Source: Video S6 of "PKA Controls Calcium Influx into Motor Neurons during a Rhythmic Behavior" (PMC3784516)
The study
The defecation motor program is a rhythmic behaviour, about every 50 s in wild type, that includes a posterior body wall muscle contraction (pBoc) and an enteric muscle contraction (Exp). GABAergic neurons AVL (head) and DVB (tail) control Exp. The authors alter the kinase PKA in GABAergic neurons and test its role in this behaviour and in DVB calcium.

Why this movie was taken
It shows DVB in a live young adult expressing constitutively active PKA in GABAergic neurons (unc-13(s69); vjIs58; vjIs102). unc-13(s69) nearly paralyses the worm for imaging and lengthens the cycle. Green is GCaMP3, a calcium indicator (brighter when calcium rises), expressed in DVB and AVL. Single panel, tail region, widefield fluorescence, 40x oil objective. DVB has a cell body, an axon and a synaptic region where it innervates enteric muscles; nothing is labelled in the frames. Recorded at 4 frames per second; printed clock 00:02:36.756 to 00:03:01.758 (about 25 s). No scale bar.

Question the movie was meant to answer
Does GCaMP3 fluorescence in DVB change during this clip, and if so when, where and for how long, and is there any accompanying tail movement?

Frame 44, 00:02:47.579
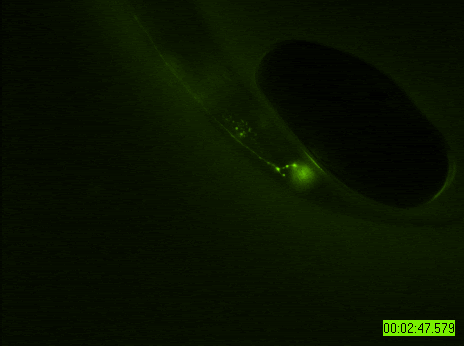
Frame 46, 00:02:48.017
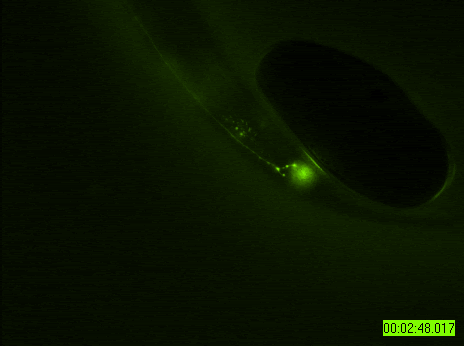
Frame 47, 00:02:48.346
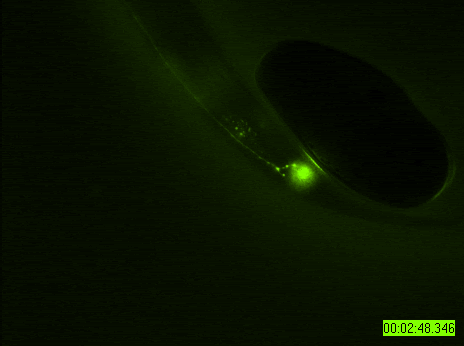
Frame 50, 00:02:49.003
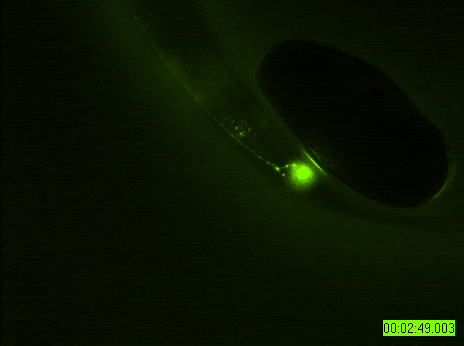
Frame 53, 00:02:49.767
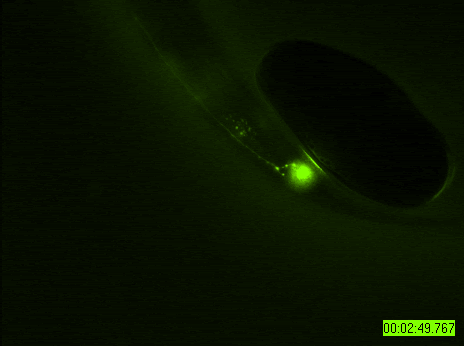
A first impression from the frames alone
A strong, long DVB response is not followed by visible Exp. The candidate synaptic beads stay bright for seconds, yet soma and gut granules keep their positions, whereas companion clips in the same background show clear tail movement at Exp. High presynaptic calcium alone therefore seems insufficient to drive contraction. Possible reasons are no matching AVL activity, poor GABA release outside the gut cue, a calcium source that does not trigger release, or enteric muscle that is receptive only in part of the cycle. A weak contraction out of the focal plane could be missed.

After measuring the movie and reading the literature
Nerve calcium surge without gut muscle contraction: already reported
In one recorded event in a worm with PKA locked on in its GABA nerve cells, the tail neuron DVB shows a seven-second calcium surge with no visible gut muscle contraction, and the authors themselves report, count and discuss such events.

DVB is the tail motor neuron that releases GABA to make gut muscles contract and expel waste. The first reader saw a strong, long DVB calcium rise without expulsion-like movement. In this one event (1 of 1), that is correct. Why the muscle stayed still could not be tested: muscle calcium, GABA release and the AVL cell body are not imaged.

The beads beside the cell body light up at frames 40-42, before the soma, stay above half maximum for about seven seconds, and return to baseline by frame 77. The tissue hardly moves: a soma-free patch shows zero whole-pixel steps through the spike onset, and slow drift stays under 2.1 px over the clip, about as much as the neighbouring dark object. Artificial shifts of 0.5 px were recovered. A 2.9 px soma jump at frame 42 runs against this; it coincides with bead light entering the measurement and the tissue does not follow, but a 2-3 px offset is not fully resolved. A contraction out of the image plane cannot be excluded.

The same type of tracker sees contraction where it should. In the same genotype, a cycle-locked spike (S5) comes with tissue steps of 13-21 px per frame; wild type (S1) reaches 19. GABA-deficient unc-25 (S3) shows a spike with at most 1.4. The only other ectopic clip (S12) also shows none, but in a different genotype with possibly weakened muscle.

One measurement weakens a simple reading: by the same measure, this spike is smaller than the S5 spike (2.3 vs 3.9), and in unc-2 mutants smaller spikes go with failed expulsion (Fig 6D). Yet the paper finds ectopic amplitudes no lower than wild type. A missing cycle-locked condition remains the best single explanation, at about 45%. It is not an absolute gate: 6 of 26 ectopic spikes did have an Exp, and some cycle-locked PKA[CA] spikes did not (Fig 7C). Absent AVL firing is not shown either; a forward-running fibre brightens within a frame of the beads, though it may be DVB's own axon.

None of this is new. The video's caption says ectopic spikes generally did not produce Exp; the text counts 6 of 26; Figure 5 plots such traces; the Discussion proposes a missing permissive signal or refractory muscle. Later work (PMC9120479) shows that reliable expulsion needs AVL and DVB together, and that misaligned DVB firing in inx-1 mutants can accompany expulsion, which argues against a strictly refractory muscle.

Verdict: observation confirmed for one event; insufficiency of DVB calcium supported for that event only; proposed causes untested; already in the source paper.

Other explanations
1. AVL did not co-fire (about 18%). FOR: in PMC9120479, inx-1 cycles with AVL alone gave expulsion in 50% (n=8), both in 100%. AGAINST: AVL also carries PKA[CA], AVL and DVB are gap-junction coupled and co-fired in some coiled worms; the anterior fibre brightens here within a frame, though it may be DVB's own axon. Untested.

2. Spike too small to drive Exp (about 12%). FOR: with the same annulus measure dF/F0 is 2.29 here vs 3.93 in S5 (high-pass 2.95 vs 6.14); in unc-2, cycles without Exp have smaller spikes (Fig 6D). AGAINST: S1, with Exp, measures 0.77 (high-pass 1.69), though its baseline is contaminated by granules and motion; the paper's groups do not differ (2.08 ectopic vs 1.83 wild type). Between-worm comparisons are weak.

3. GABA release fails despite calcium (about 10%). FOR: resembles unc-25 (S3). AGAINST: same strain performs Exp in S5. Untested.

4. Calcium source that does not trigger release (about 5%). FOR: ectopic spikes persist in egl-19;unc-2 (Fig S4). AGAINST: rise begins at the beads. Untested.

5. Missed weak or axial contraction (about 5%). FOR: single plane, unresolved 2-3 px soma offset. AGAINST: granule steps 0, correlation at least 0.96; an S5-sized Exp is ruled out.

6. Tail held by the adjacent dark object (about 4%). A similar object in S5 did not prevent Exp, but contact differs.

7. Splice, drift or display artefact (about 1%).

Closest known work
NEAREST: PMC3784516 (source; opened): same clip, same observation, counted (6 of 26 with Exp), same permissive-phase explanation. What is left as new: nothing of biological substance; only my pixel-level motion limit for this one clip.

PMC9120479 (opened): AVL and DVB fire synchronized calcium action potentials; reliable expulsion needs both; inx-1 mutants show misaligned DVB firing that can accompany expulsion. Differs: gap-junction mutant, freely moving, no PKA change. It discusses Choi et al., which my search did not return and I did not open.

PMC10349088 (opened, passages): PKA[CA] in the head mesodermal cell causes ectopic spikes never associated with aBoc, at 20% of normal amplitude. Differs: other cell, other step, small spikes.

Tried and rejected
Phase-correlation tracking failed on an unsupported argument; replaced by template matching. Soma jump at frame 42 rejected as contraction because tissue does not follow. My earlier statement that the S5 spike is of similar size is withdrawn: the matched measure gives a larger S5 spike, and S5 does not return to baseline (end dF/F0 0.5-0.6), so it may be inflated by soma glow. S1's first 6.75 s width was a pBoc granule artefact and its 0.25 s matched width is also unreliable; not used. The matched annulus gives 7.75-8 s for the main event vs 7.0 s from the beads, so duration is 7-8 s by method, above the paper's mean of about 5 s. Fibre analysis crashed on the last, most anterior segment; no conduction direction claimed.

